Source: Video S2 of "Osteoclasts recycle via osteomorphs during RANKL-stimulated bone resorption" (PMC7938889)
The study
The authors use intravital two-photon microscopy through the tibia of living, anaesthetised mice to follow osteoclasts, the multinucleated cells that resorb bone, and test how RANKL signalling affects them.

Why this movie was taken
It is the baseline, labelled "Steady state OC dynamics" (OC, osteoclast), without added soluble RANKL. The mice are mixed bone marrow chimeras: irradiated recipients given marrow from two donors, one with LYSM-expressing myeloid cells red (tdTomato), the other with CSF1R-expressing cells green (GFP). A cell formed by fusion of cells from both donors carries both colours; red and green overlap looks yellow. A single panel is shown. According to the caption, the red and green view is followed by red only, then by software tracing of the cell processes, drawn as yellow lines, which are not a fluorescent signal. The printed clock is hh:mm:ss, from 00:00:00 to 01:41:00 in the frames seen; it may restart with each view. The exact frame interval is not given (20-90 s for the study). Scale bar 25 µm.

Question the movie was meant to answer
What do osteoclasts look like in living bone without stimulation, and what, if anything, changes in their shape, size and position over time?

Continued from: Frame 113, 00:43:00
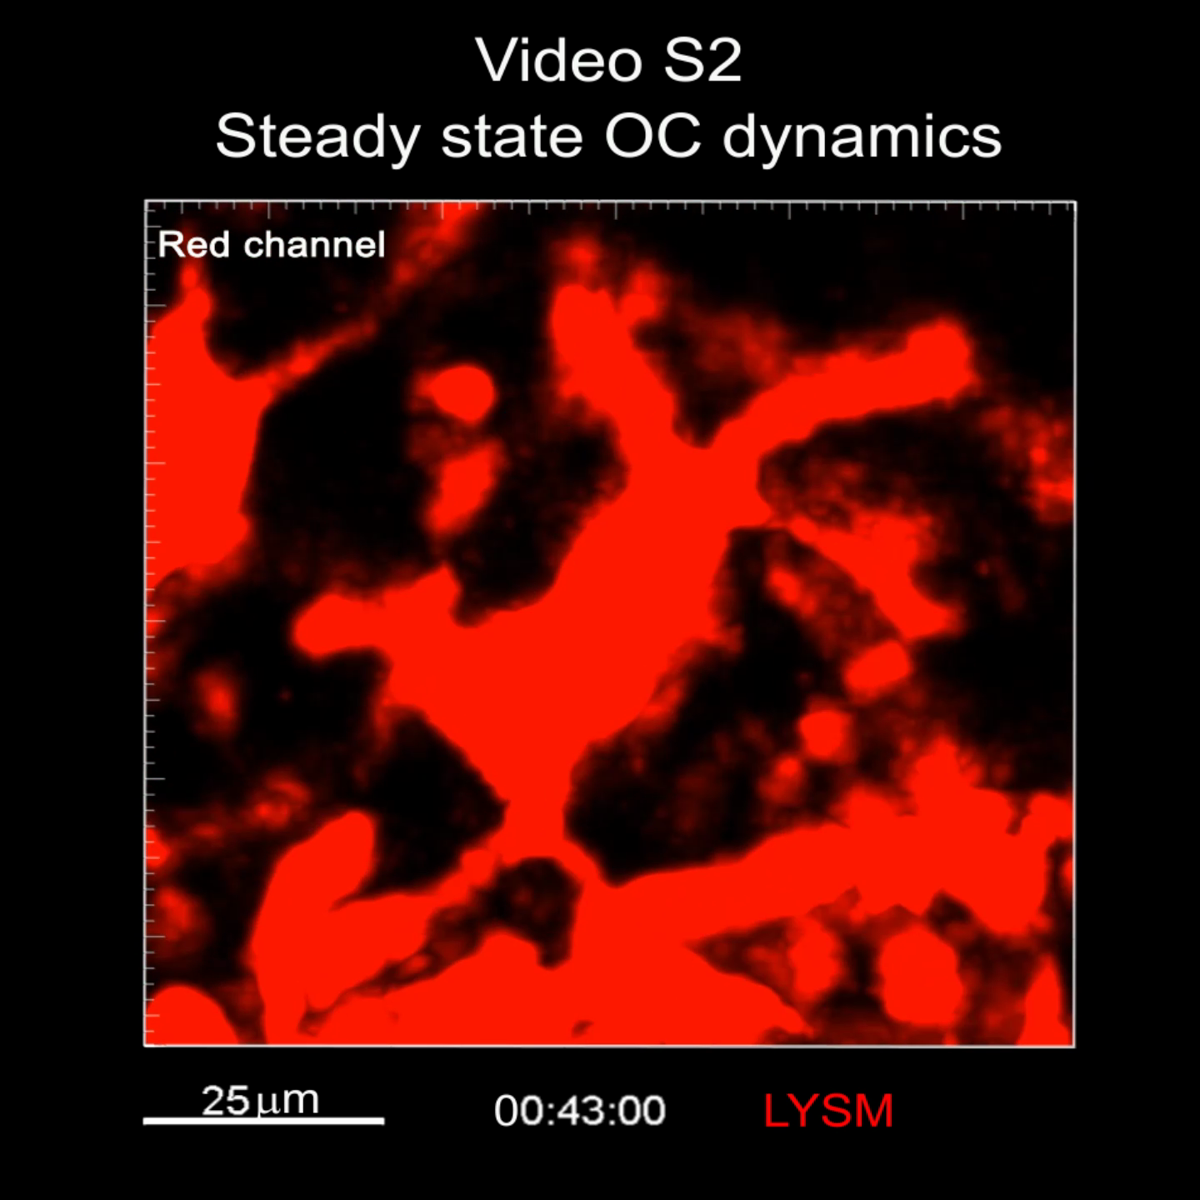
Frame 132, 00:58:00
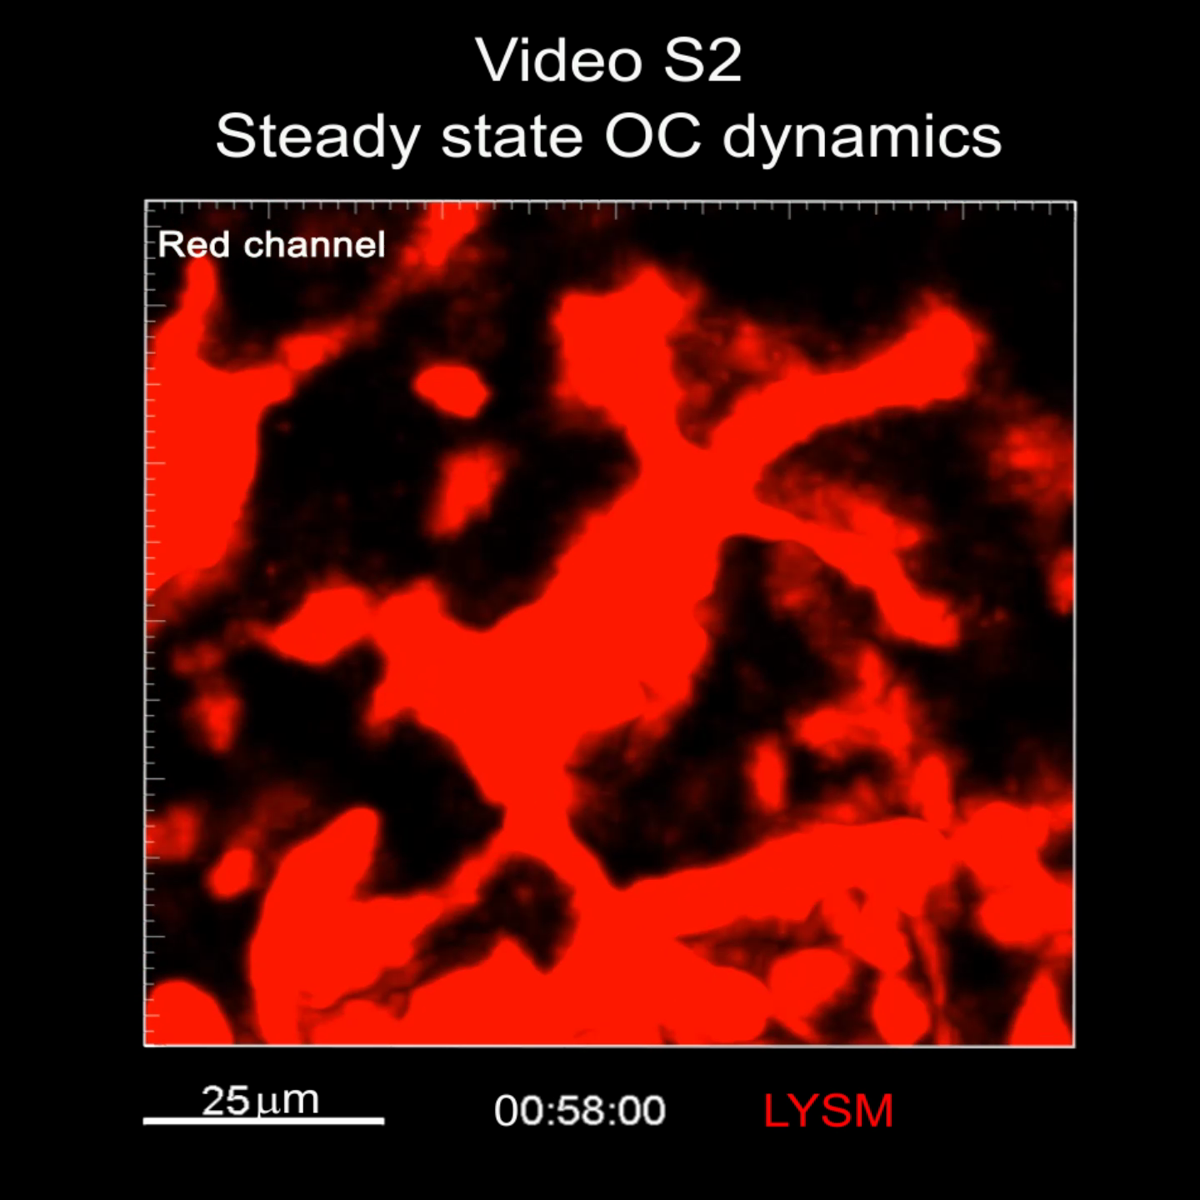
The central osteoclast remains anchored while its arms change independently over these 15 minutes. The upper arm's second lobe is already faintly present by 00:48, then fills in to give a two-lobed end roughly 14 µm across by 00:58, so the lobe reported lost earlier was not permanently retracted. The side arm reaches about 2 µm farther out by 00:54, then narrows slightly behind its tip between 00:56 and 00:58. Its neck has now formed, filled and re-formed without separation, which fits reversible local contraction and cytoplasmic flow. The lower arm stays joined to the network at a similar width.

The far end of the lower network pulls back from the field edge around 00:47-00:51, ending in a rounded margin, and meets LYSM-positive material there again by 00:54. This looks like a contact between neighbours loosening and returning. Along the network's upper edge, a bump gives way by 00:48 to a separate round LYSM-positive cell, indistinct by 00:51, probably a leukocyte resting there rather than osteoclast budding. Nearby small cells multiply in view, then merge into a cluster, probably by crawling into contact or overlap.

The rounded profile beneath the network blends with its neighbours, then gives way to smaller bodies and thin strands, making a mobile neighbour more likely than an osteoclast fragment.

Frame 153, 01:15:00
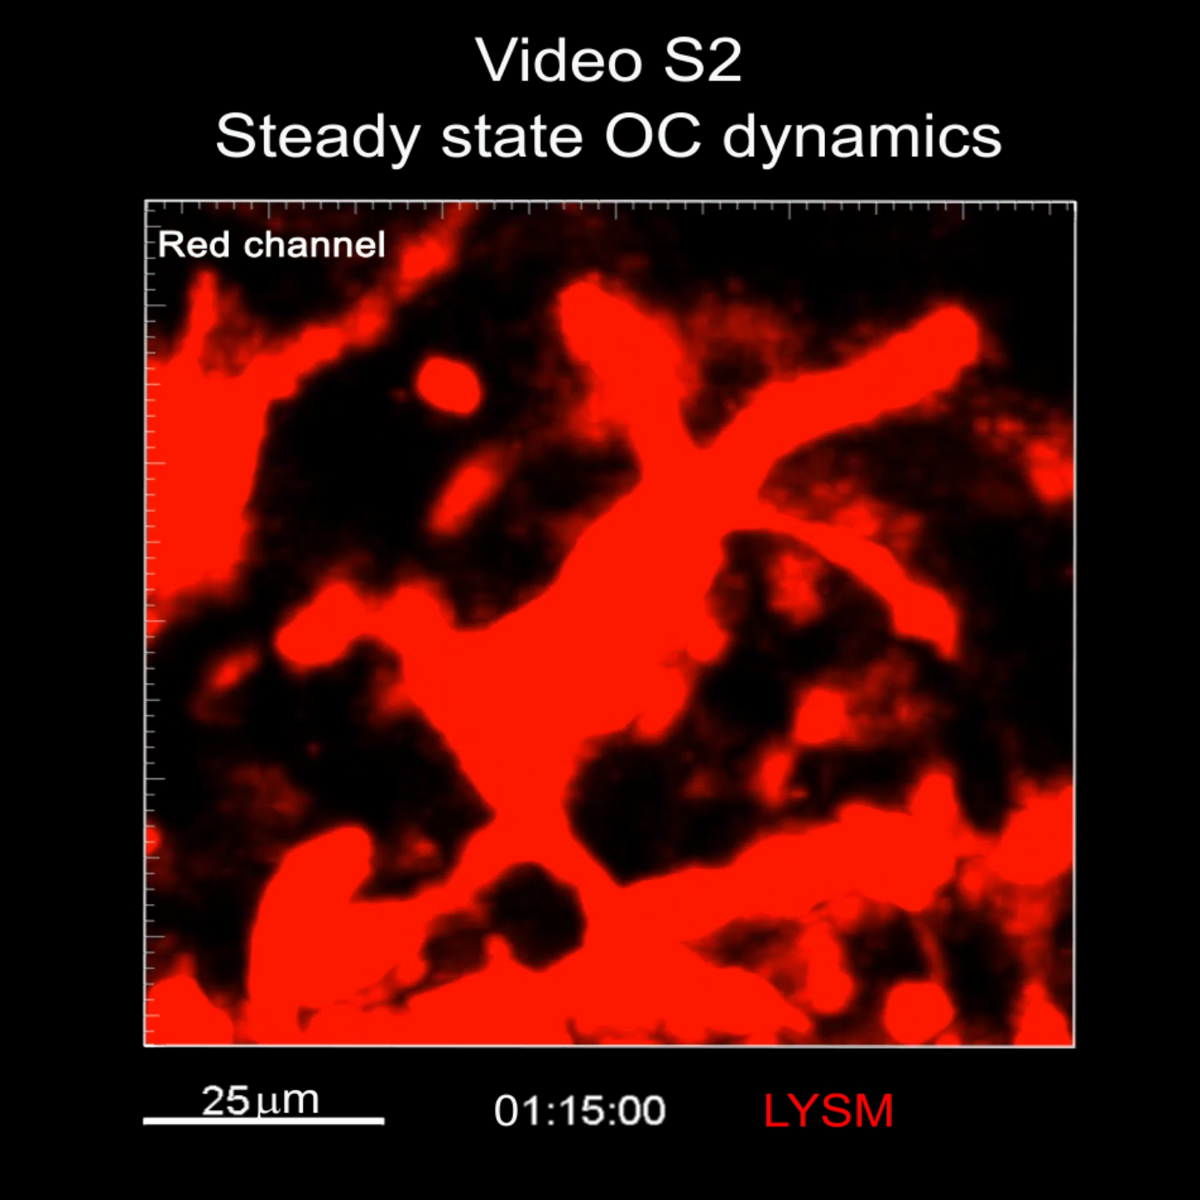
The central osteoclast stays anchored through another 17 minutes while some arms slim and one connection fills out. Its upper arm loses the two-lobed end, mostly after 01:04, becoming a single tapered finger, so that broadening was reversible. The side arm keeps its length and its rounded tip. The lower arm's stem swells from about 7 to 10 µm around 01:07-01:11 and is back near 8 µm at 01:15, while its branch to the neighbour beside the network becomes fuller, probably as cytoplasm or membrane spreads along it. The curved arm's base dims between about 01:06 and 01:10, amid wider blurring, but is continuous by 01:12, favouring thinning or tissue motion over breakage.

At its far end, the lower network parts at 01:02, touches again by 01:04, and is reduced to a narrow bridge by 01:12-01:15. Adjoining cells probably loosen and renew a contact; this favours touching neighbours there over shared cytoplasm, but fission of a fused cell cannot be excluded.

Above it, the small LYSM-positive cluster compacts into one body about 9 µm across by 01:00, shrinks to about 7 µm, and stays within a few µm of the same place beside a smaller companion. Some of its leukocytes have probably left, while the remaining cells linger.

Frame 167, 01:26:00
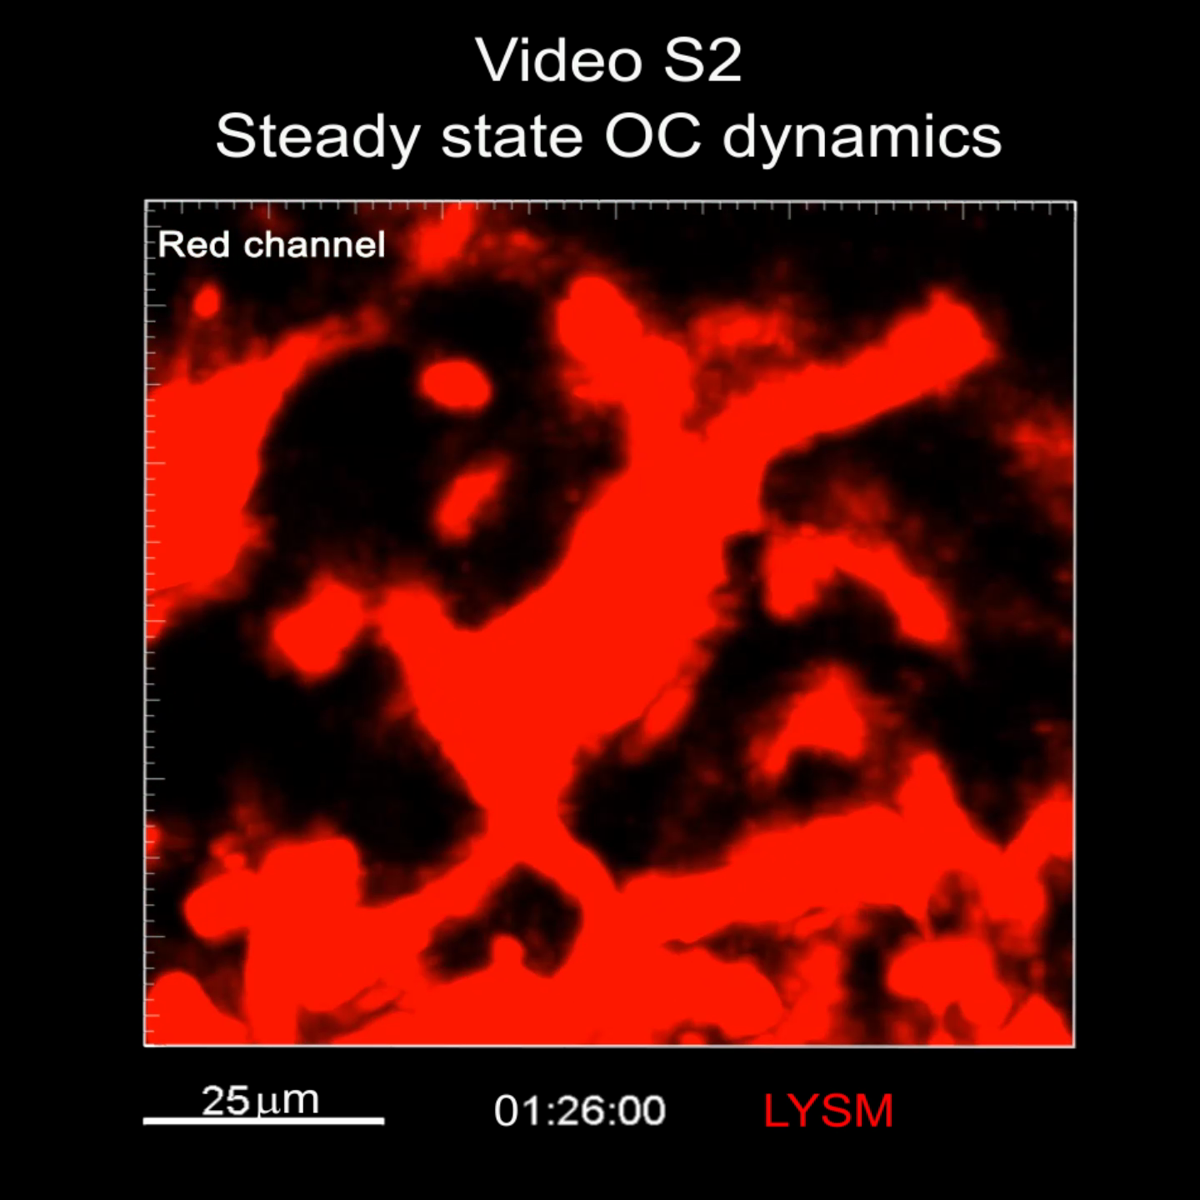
The central osteoclast stays put over these 11 minutes while contacts around it loosen and re-form. At the far end of the lower network, the two parts join around 01:18, stand apart again at 01:19-01:22, and are in contact from 01:23 to 01:26. The gap is therefore reversible, which argues against lasting fission; renewed contact between neighbours is likelier than re-fusion, though saturation hides any membrane.

The curved arm's base dims repeatedly from 01:16 and stays dim at 01:24-01:26. Its near end now coincides with an LYSM-positive mass beneath it. The side arm's neck narrows to about 3 µm at 01:16-01:18 and again at 01:24, and is about 4 µm at 01:26, without separating. At 01:18 the whole arm dims, not only its neck, so movement of the arm or of the imaged volume probably contributes; shedding is not shown.

Two small cells above the network meet in an arch by 01:20, partly separate, then join again, without leaving their place. Beside the lower neighbour, a body about 7-8 µm across appears as a bulge around 01:17, stands apart at 01:24, then abuts it at 01:26, so it is probably a mobile myeloid cell rather than a new arm.

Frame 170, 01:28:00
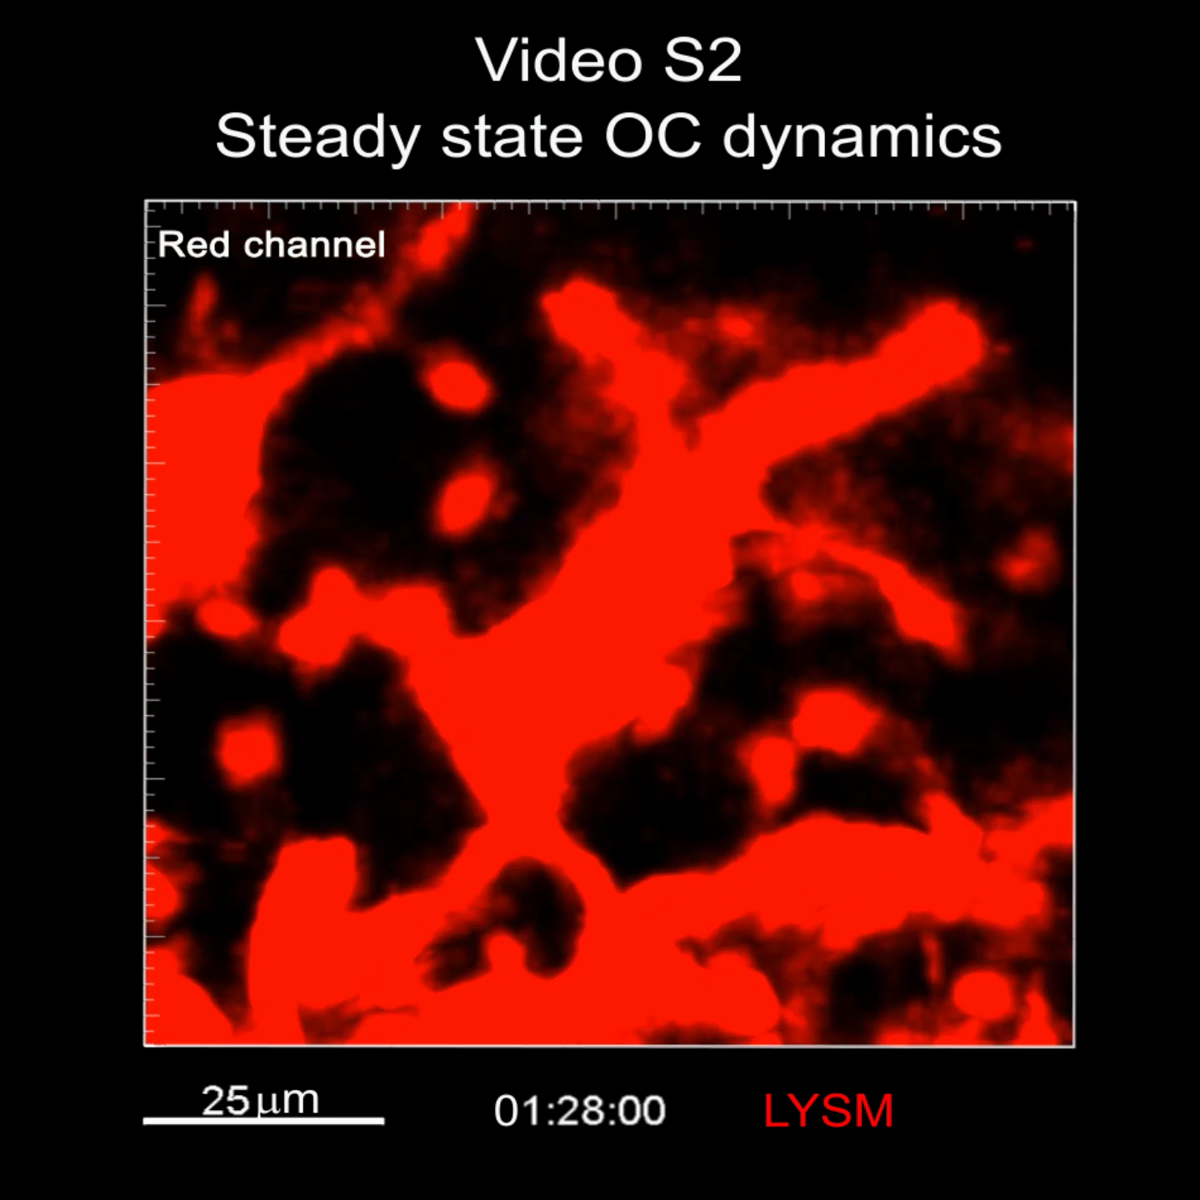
A small myeloid cell crawls away from the lower neighbour while the central osteoclast stays anchored. The LYSM-positive body that abutted the neighbour at 01:26 is free by 01:27 and moves into the dark space toward the side arm, covering about 17 µm in steps of roughly 6 µm. That steady path and speed fit a neutrophil or monocyte, strengthening the view that it was not an osteoclast arm. A second small cell becomes distinct beside the side arm's tip.

The side arm's neck widens from about 4 to 6 µm by 01:27, and a small knob then rises on it, again arguing against shedding. Beneath the curved arm, the mass resolves into a rounded body and fades, while a thin strand again joins arm to body. The mass was probably a passing cell.

The arch above the network separates into two cells, which end nearly touching and have kept this place since about 01:04, unlike the crawling cell. A small spindle beside the osteoclast's flank blends into its outline, but saturation cannot distinguish contact from fusion.

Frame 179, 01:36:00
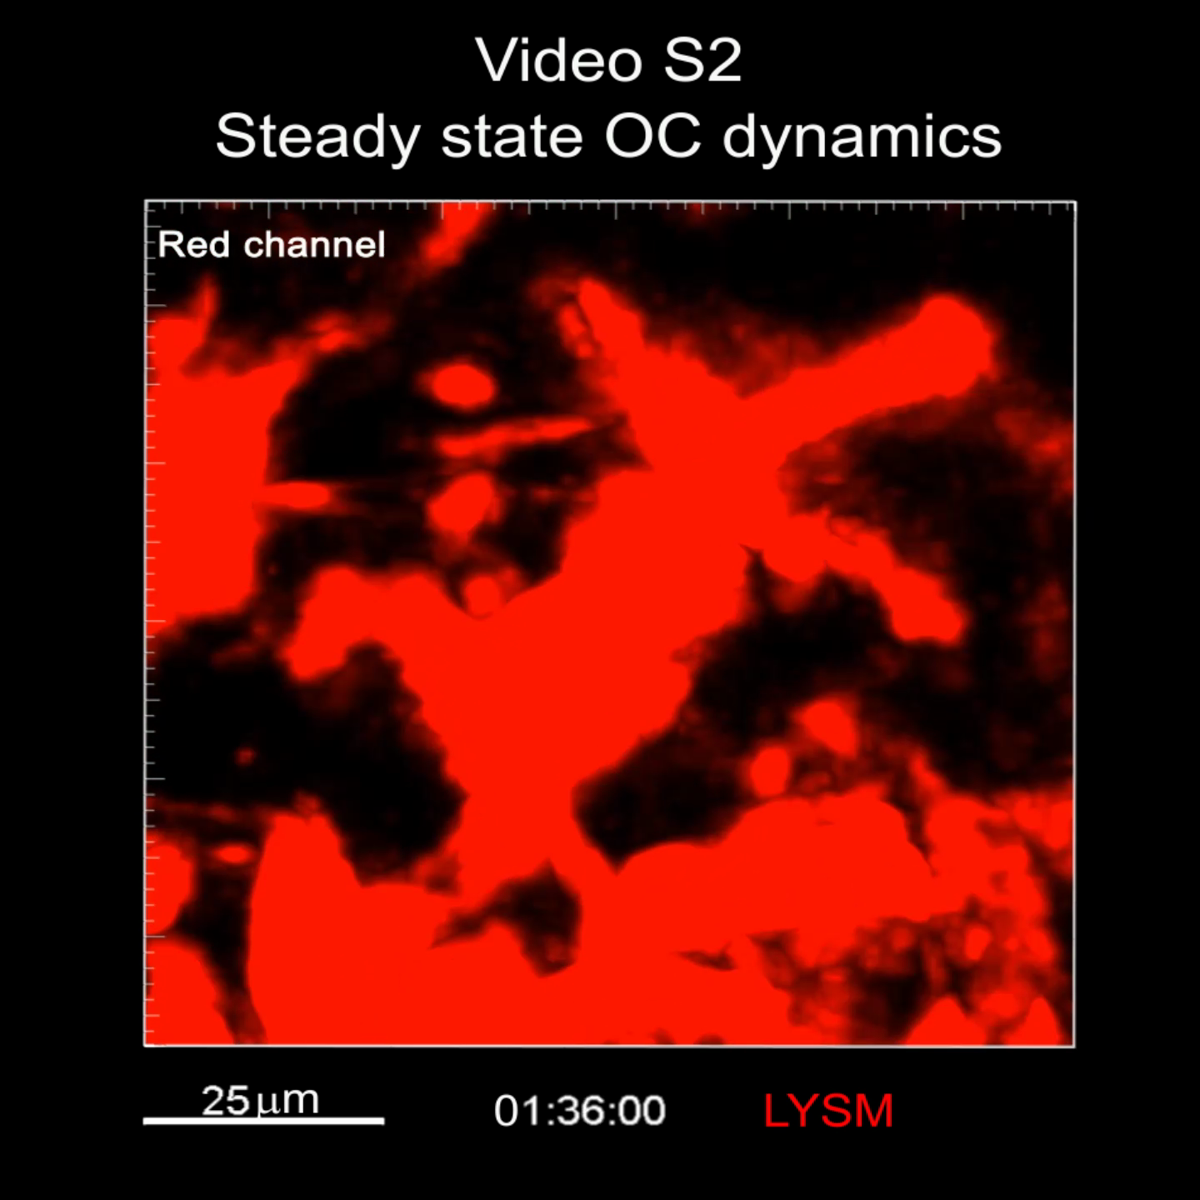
The central osteoclast stays anchored while its arm bases fill out and contacts around it shift. The side arm's neck narrows to about 4 µm at 01:32 but stays joined, then is about 7 µm wide by 01:34, another reversible constriction. The lower stem widens from about 8 to 11 µm and the upper fork fills in, probably partly through cytoplasmic flow. The curved arm also regains a thick base, but several bases thickening together suggests that tissue motion or a shift of the imaged volume contributes.

The far end of the lower network reopens: small holes appear by 01:31, a clear gap at 01:32-01:34, then granular signal occupies that region. Repeated loosening supports touching cells there, while the granularity could be small myeloid cells, debris or fine processes overlapping in depth, so death or fission is not shown.

The crawling LYSM-positive cell moves on toward the side arm. By 01:31 one irregular cell touches the arm's tip where two small cells had been nearby, so it may be either of them; by 01:34 it is no longer distinct, and fusion remains unproven. The horizontal streaks at 01:36 probably reflect motion during scanning, not new processes.

